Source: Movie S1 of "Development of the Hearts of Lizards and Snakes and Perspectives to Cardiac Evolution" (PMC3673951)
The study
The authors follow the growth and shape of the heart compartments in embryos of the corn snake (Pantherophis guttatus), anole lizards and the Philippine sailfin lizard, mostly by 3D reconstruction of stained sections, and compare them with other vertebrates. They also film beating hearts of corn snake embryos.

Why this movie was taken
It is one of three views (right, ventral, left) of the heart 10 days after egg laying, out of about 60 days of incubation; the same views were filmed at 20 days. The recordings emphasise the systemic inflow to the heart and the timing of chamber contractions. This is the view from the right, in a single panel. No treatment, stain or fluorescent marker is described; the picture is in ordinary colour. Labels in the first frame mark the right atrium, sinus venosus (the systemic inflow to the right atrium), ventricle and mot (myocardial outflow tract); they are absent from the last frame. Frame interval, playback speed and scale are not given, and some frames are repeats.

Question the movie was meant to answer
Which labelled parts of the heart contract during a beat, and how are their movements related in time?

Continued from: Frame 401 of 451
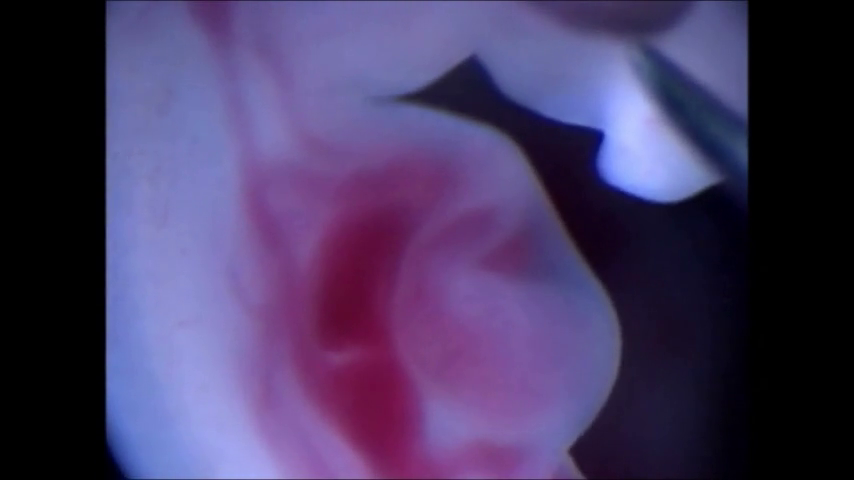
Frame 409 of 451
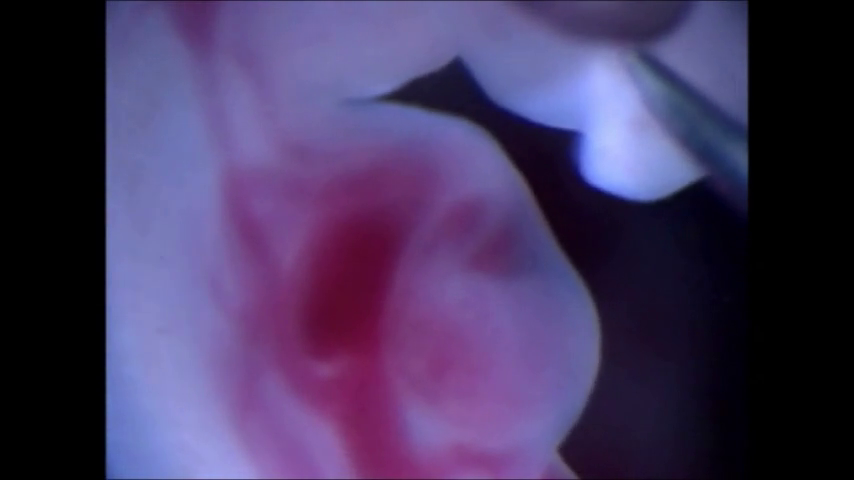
The sinus venosus starts a sixth consecutive beat just as the outflow tract finishes the previous one. The tract's curved band clears further from its ventricular end and shortens to a small rounded remnant. The sinus stays broad through most of this, then narrows and pales quickly over the last few frames. Its dorsal wall moves inward, opposite to the drift of the whole embryo, so active contraction remains the best explanation. The onset again falls a little over 40 frames after the last, as expected of a steady rhythm led from the inflow end.

The right atrium stays fully loaded and becomes slightly broader and darker near the sinus, consistent with being topped up. The sinuatrial bar has shrunk to a spot, so the inlet is probably open, although some blood could also pass back into the veins.

The ventricle regains faint blood on its atrial side before any atrial shortening, again suggesting early filling. The wedge remains filled, as expected of an uncontracted left atrium.

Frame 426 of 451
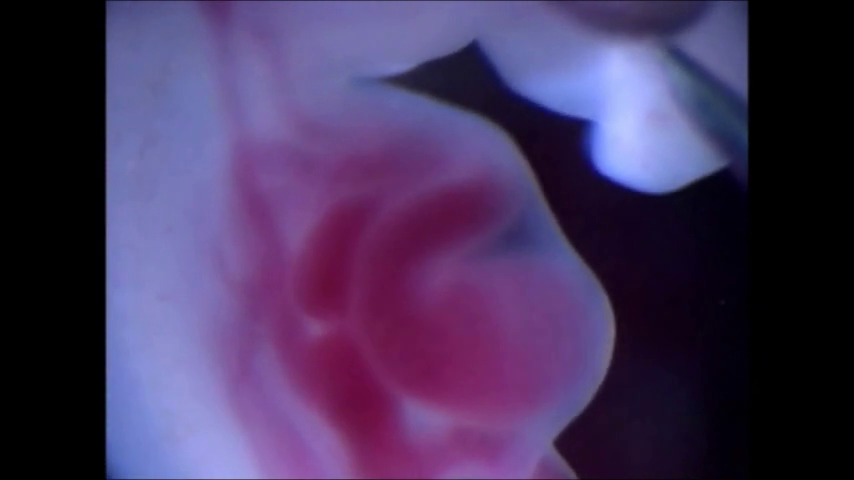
The atria contract and load the ventricle, completing the sinus-then-atrium order for a sixth beat, and by the end ventricular ejection is starting. After the sinus venosus narrows, the right atrium stays full for a few frames, consistent with sinuatrial delay. Most of its emptying is then abrupt, with slower shrinkage to a crescent afterward, while the ventricle darkens and the outflow tract distends into a long curved lumen.

The wedge slims while the right atrium still looks nearly full and the tract is only a rounded remnant, then vanishes into clear space. If it is the left atrium, it may begin emptying slightly earlier or simply show a small volume loss sooner.

The sinus widens and darkens as the atrium empties, behind a broader sinuatrial bar, fitting venous refill with limited backflow.

In the last few frames the ventricle pales, mainly ventrally, and the right atrium lengthens again. The tract remains full, so its own emptying is still to come.

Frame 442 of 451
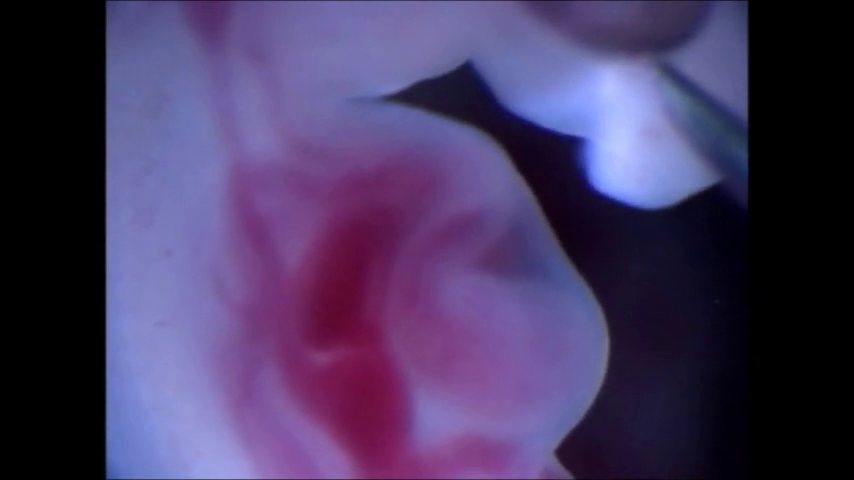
The ventricle and then the outflow tract empty to finish this beat, while the inflow side reloads. Most ventricular blood clears in the first half of the interval, when the tract is still a thick, blood-dark band. The tract then slims and pales, most completely toward the ventricle, leaving a thin remnant downstream. This is again consistent with a slow contraction wave along its muscle that helps keep the stroke from falling back.

The right atrium lengthens and broadens from the start, so it refills throughout ejection. The wedge's clear space takes on blood only once the ventricle is largely pale, and deepens steadily to the end. If it is the left atrium, its visible refilling again lags the right, perhaps because pulmonary return is small at this age.

The sinus venosus stays broad and full as the sinuatrial bar thins to an incomplete line, so venous blood probably passes through an opening inlet. Its next presystolic contraction has not begun.

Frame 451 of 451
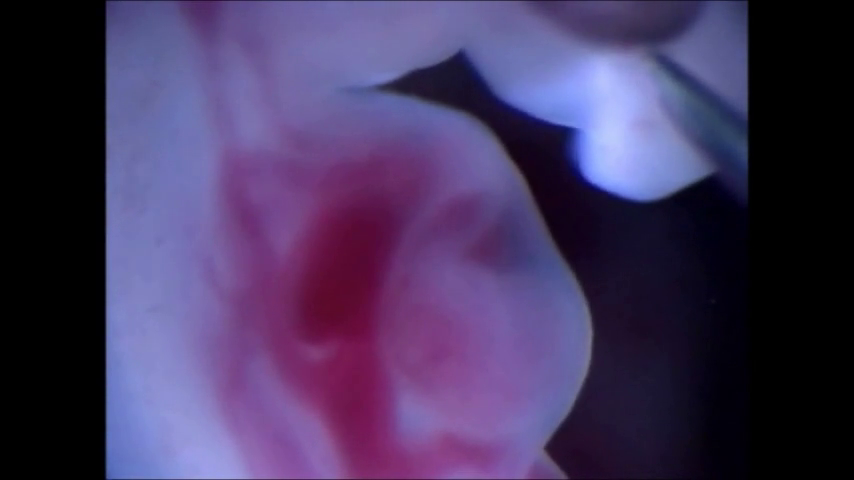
The sinus venosus contracts ahead of the right atrium for a seventh consecutive beat, and the film ends in late diastole before the atria respond. The sinus stays broad at first, then narrows quickly, its dorsal wall moving inward against the drift of the embryo. The onset is again a little over 40 frames after the previous one, so the rhythm is steady. The right atrium remains full and becomes slightly broader as the sinuatrial bar shrinks to a spot, consistent with being topped up through an open inlet.

The outflow tract has cleared to a short, rounded downstream remnant, while faint blood returns to the ventricle beside the atrium, probably early filling. The wedge stays filled, as expected of an uncontracted left atrium.

Across the film, all four labelled parts appear to contract, in the order sinus venosus, right atrium, ventricle, outflow tract. The end of outflow emptying nearly meets the next sinus contraction. Pressure and electrical activity were not recorded, so pacemaker location and conduction delays remain inferences.

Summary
This embryonic snake heart pumps in series: the sinus venosus gathers systemic venous blood and passes it through the right atrium and single ventricle to the myocardial outflow tract. Blood supplies the contrast, so filling darkens a chamber and emptying pales it. The labelled opening, frames 1–150, is one held image, caught with the sinus already narrow and the atrium full. Beating follows from frame 151 and is very regular: the ventricle fills seven times at intervals of 42–43 frames, with no dropped beat. Every sixth frame is a repeat, so a beat holds about 35 distinct images.

The sinus is narrow and pale before every atrial contraction. Seven narrowings are filmed from their start, near frames 193, 235, 279, 322, 364, 408 and 448; the atrial response to the last is not filmed. The sinus loses about a third of its width, and the atrium empties some 8–9 frames later, about a fifth of a cycle. The right atrium then shrinks abruptly as the ventricle and outflow tract distend together (160–167, 202–207, 287–294, 372–376). After a brief hold, the ventricle clears while the tract stays full (317, 385). The tract empties last (279, 401, 442), as the atrium refills.

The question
All four labelled parts appear to contract, in the order sinus venosus, right atrium, ventricle, outflow tract. The right atrium and ventricle alternate: the atrium empties into a relaxed ventricle and refills during ejection. The outflow tract fills with the ventricle but empties later, nearly meeting the next sinus contraction.

The atrium-to-ventricle order is clear (288–317, 376–401). Delayed outflow emptying is clear (385–409, 426–451), but active contraction is inferred. Sinus contraction is well supported (191–199, 317–324, 401–409, 442–451): it happens while the ventricle is small, and the dorsal sinus wall moves inward against the drift of the embryo in the later beats. Drainage is not fully excluded. In pythons, sinus pressure rises before right atrial pressure, and a sinuatrial delay lets the sinus help fill the atrium (PMC5532247), which fits this order. Without a frame interval or electrical recording, delays cannot be given in seconds.

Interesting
1. The wedge of blood beside the outflow tract empties with the right atrium, or slightly before it, but visibly refills later (376–401, 426–442). It is very probably the left atrium, which the authors label in this place in their ventral view of the same stage. Small pulmonary return could delay its filling, but the outflow tract may also hide it. Fairly sure of its identity, less of the cause. Dye injection into the pulmonary vein would test this.

2. The pale bar between sinus and right atrium broadens as the atrium empties and thins to a spot before the next atrial contraction. It probably is a working sinuatrial valve; a two-leaflet muscular valve guards this junction in other reptiles (PMC5532247). Moderately sure; atrial shape change could mimic it. High-speed Doppler or optical coherence tomography could measure backflow, and sections could show leaflets.

3. The outflow tract clears from its ventricular end, leaving a downstream remnant (279, 401–409). In the early chick heart the outflow cushions close the lumen in the same direction and prevent backflow before valves form (PMC3402486). A slow contraction wave may do the same here. Fairly sure of the direction, less of the function. Optical mapping with simultaneous flow and pressure recording would separate active contraction from recoil.

